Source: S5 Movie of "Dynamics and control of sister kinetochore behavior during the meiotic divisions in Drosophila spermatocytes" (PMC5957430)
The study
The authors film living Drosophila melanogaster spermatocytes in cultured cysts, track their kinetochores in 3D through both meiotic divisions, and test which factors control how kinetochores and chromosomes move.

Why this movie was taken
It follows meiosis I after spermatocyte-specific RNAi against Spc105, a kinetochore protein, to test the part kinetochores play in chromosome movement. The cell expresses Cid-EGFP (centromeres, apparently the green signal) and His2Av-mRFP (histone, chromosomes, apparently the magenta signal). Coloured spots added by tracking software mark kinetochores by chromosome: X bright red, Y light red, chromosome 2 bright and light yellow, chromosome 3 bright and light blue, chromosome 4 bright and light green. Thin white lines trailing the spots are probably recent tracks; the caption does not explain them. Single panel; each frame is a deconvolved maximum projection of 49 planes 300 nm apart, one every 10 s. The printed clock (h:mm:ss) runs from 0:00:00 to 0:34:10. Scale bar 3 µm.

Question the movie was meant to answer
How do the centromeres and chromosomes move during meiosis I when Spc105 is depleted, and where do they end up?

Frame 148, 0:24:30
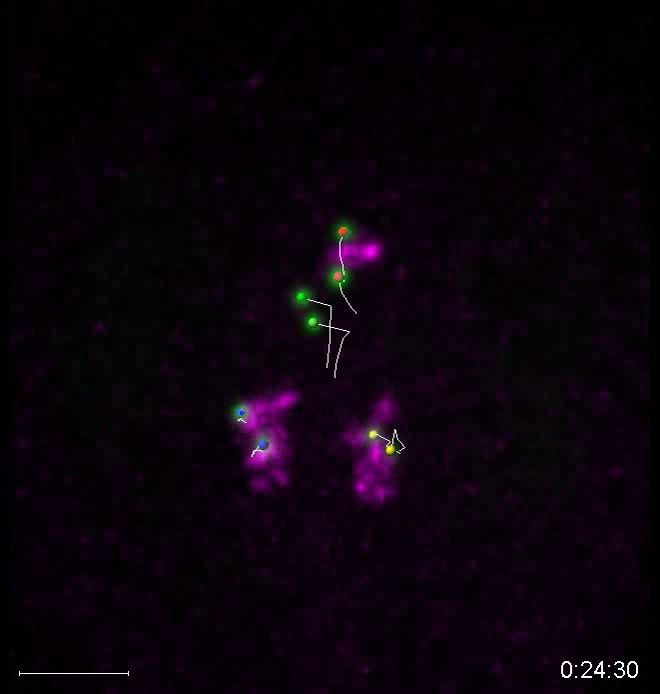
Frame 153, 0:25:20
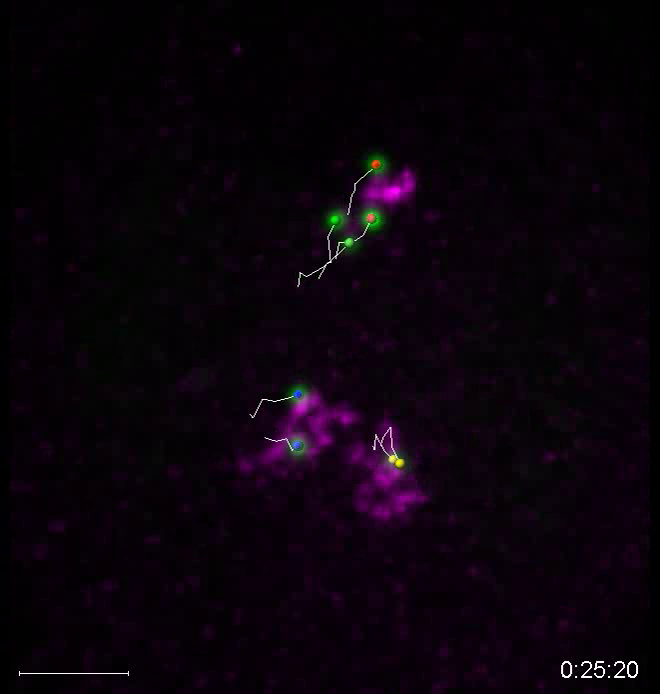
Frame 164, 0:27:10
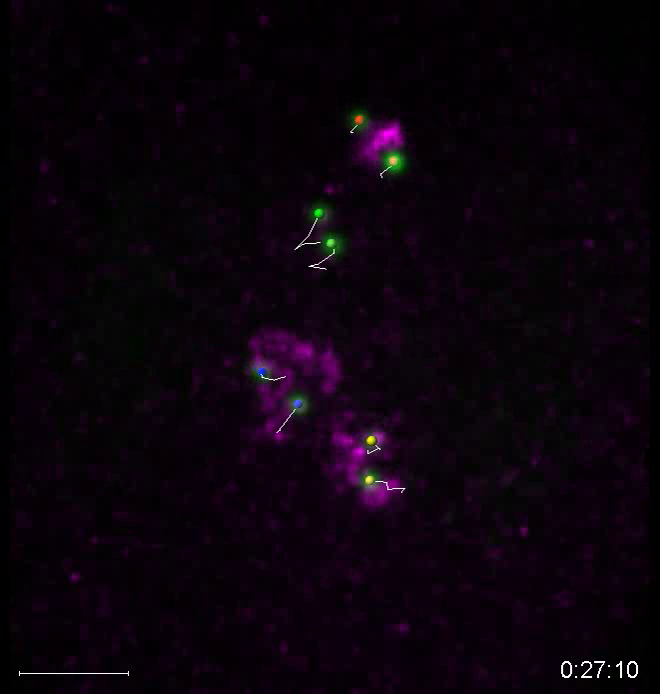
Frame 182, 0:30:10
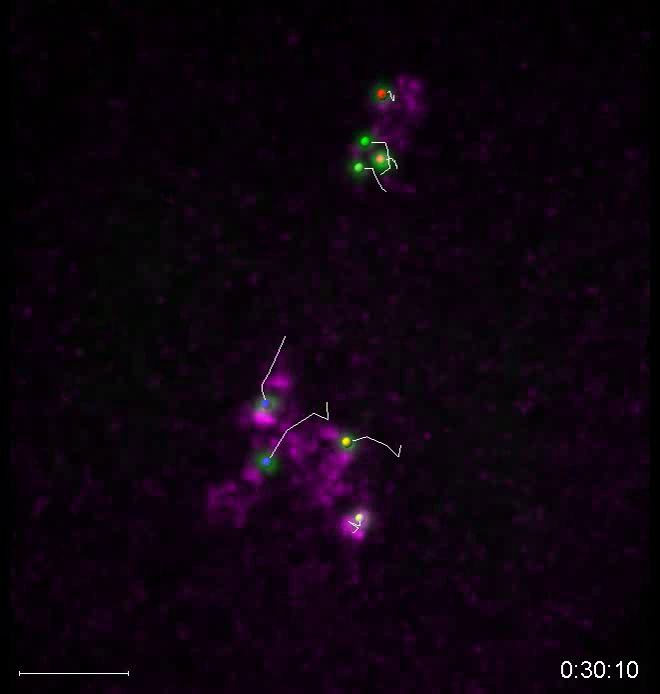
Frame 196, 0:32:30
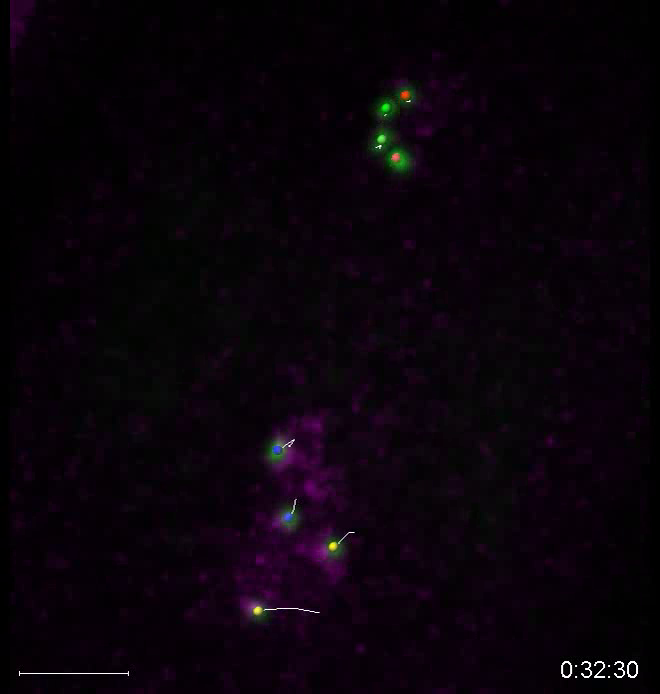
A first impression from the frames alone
The two chromosome groups separate in two steps, and each step moves mainly one group. The sex bivalent and fourth chromosomes leave first, from about 23:20, before the chromatin loosens, while the autosomes barely move. After about 29:40 the roles reverse. The outermost chromosome 2 centromere advances about 4 µm along the axis in roughly 4 min, while X shifts only about 0.2 µm. Symmetric spindle elongation should move both groups outward together. One inference is an early pole-directed transport of the small chromosomes, followed by a separate anaphase movement of the autosomes. Another is that the first group had already reached a pole held against the cortex, so later elongation showed only on the other side. The notes give both movements but do not treat the alternation as evidence for two mechanisms.

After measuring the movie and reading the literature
Chromosomes without kinetochores leave for poles at different times
In the one filmed fly sperm-precursor cell lacking a key kinetochore protein, the sex chromosomes travelled to one end first and the large autosomes moved towards the other end about six minutes later, while the tiny fourth chromosomes moved in bursts; what forces did this, and whether other cells do it, is untested.

The decisive tests, following the poles, filming more depleted cells and blocking the furrow, could not be run. What follows rests on one cell of one.

Without Spc105, bivalents are not pulled apart but still travel to the ends of the cell. The first reader saw two turns, and the pixels largely agree. Mitochondrial autofluorescence forms two bands beside the spindle, whose mid-plane serves as a stand-in for the equator. From 23:20 to 29:40 X moved 5.7 µm away from it while chromosome 2 gained 0.9 µm. From 29:40 to 34:10 chromosomes 2 and 3 gained 4.1 and 4.3 µm and X 0.9 µm. The mid-plane shifted only about 0.7 µm in the second period, so drift does not create the alternation.

Several measurements spoil a tidy two-group picture. The fourth chromosomes leave with XY, fall back, stall, and run again at 28:20. Chromosome 3 first moves toward the equator. X is already moving at 22:30, and chromatin loosening overlaps its run.

The force is untested. The paper suggests non-kinetochore microtubule contacts, or cytoplasmic flow from the furrow as perhaps the main driver. Band separation stayed flat until 25:50, when X had covered about 4.7 µm, then fell to 8.1 µm; the autosome-side edge moved inward at least about 1.8 µm late on. That fits furrow-related force better for the second step. Against it, narrowing precedes autosome departure by minutes, the bands had also drawn together long before any departure, and they changed shape during step 1. The authors' telophase mark, matched through Fig 3A to frame 136, falls at about 22:30, so furrow activity in step 1 is not excluded.

The simplest account is asynchronous exit toward opposite ends. The outermost centromeres finish 8.5 and 8.1 µm from the mid-plane and X slows to a plateau, as if it had arrived first. Yet the autosomes are still moving at the last frame and chromosome 3 is only 5.1 µm out, so the symmetry is partial. The assumption that symmetric elongation must move both groups requires both to be attached near poles, which is unknown.

One control anaphase shows both sets moving in the same frames, unequally. The meiosis II stills do not help, since one of the two outlying dyads was outlying earlier. The order of departure is absent from the passages I read and not plotted as position, although Fig 3A contains the tracks. Kinetochore-free segregation is known elsewhere. What is new is the timing in one cell: real, modest, and its cause open.

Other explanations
1. Two mechanisms (about 25%): non-kinetochore transport of small chromosomes, then elongation or flow for autosomes. FOR: band separation is flat while X covers about 4.7 µm; autosomes move during narrowing. AGAINST: narrowing starts near 26 min, over 3 min before the autosomes leave; the fourths also move during narrowing; the bands had already come closer (11.8 to 10.2 µm, 14:10-21:40) before any poleward movement, so band spacing is not a specific furrow marker; the bands shorten along the axis and the left one rotates during step 1; the authors' telophase mark falls at about 22:30. Timing does not identify a force.

2. Furrow-driven cytoplasmic flow for both steps (about 15%), the paper's suggested main driver. FOR: the authors' telophase mark and the band shape changes in step 1. AGAINST: no net narrowing until about 26 min, and chr 3 moves inward while XY moves out.

3. Drift or displacement of the whole cell (about 5%): the mid-plane moved only about 0.7 µm in step 2, so it does not remove the alternation. Mitochondria can deform, so the reference is imperfect.

4. Tracking or display artefact (under 5%): the chromatin itself moves with the spots.

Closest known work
Nearest opened: PMC5957430 (source). Same cell, same kinetochore-independent poleward movement. Left as new: the order and per-chromosome displacement, in one cell.
PMC4481507 (opened at keyword passages): C. elegans oocytes segregate chromosomes without kinetochores on lateral microtubule bundles; there the poleward movement is described as coordinated.
PMC4608789 (opened at keyword passages): Drosophila oocytes lacking SPC105R; acentrosomal female meiosis, chiefly orientation before anaphase, no alternation found in those passages.
Abstract or opening only: PMC2664963 (DNA beads without kinetochores move poleward in mouse eggs), PMC7101234 (X lags in C. elegans males, kinetochore-tethered), PMC12621997 (asymmetric anaphase A in C. elegans embryos).

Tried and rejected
Region segmentation of the right mitochondrial band merged with spindle haze, replaced by projected profiles. Inner-edge band spacing was too noisy (3.9-8.9 µm swings), so centroid spacing was used. The neighbouring nucleus was unusable as a drift marker. No sharp rim ahead of X. S6C Fig as a repeat: withdrawn, since one of the outlying dyads was already outlying at t2. Poles were not measurable. Searches gave no direct precedent in the titles and openings returned; a limited search.

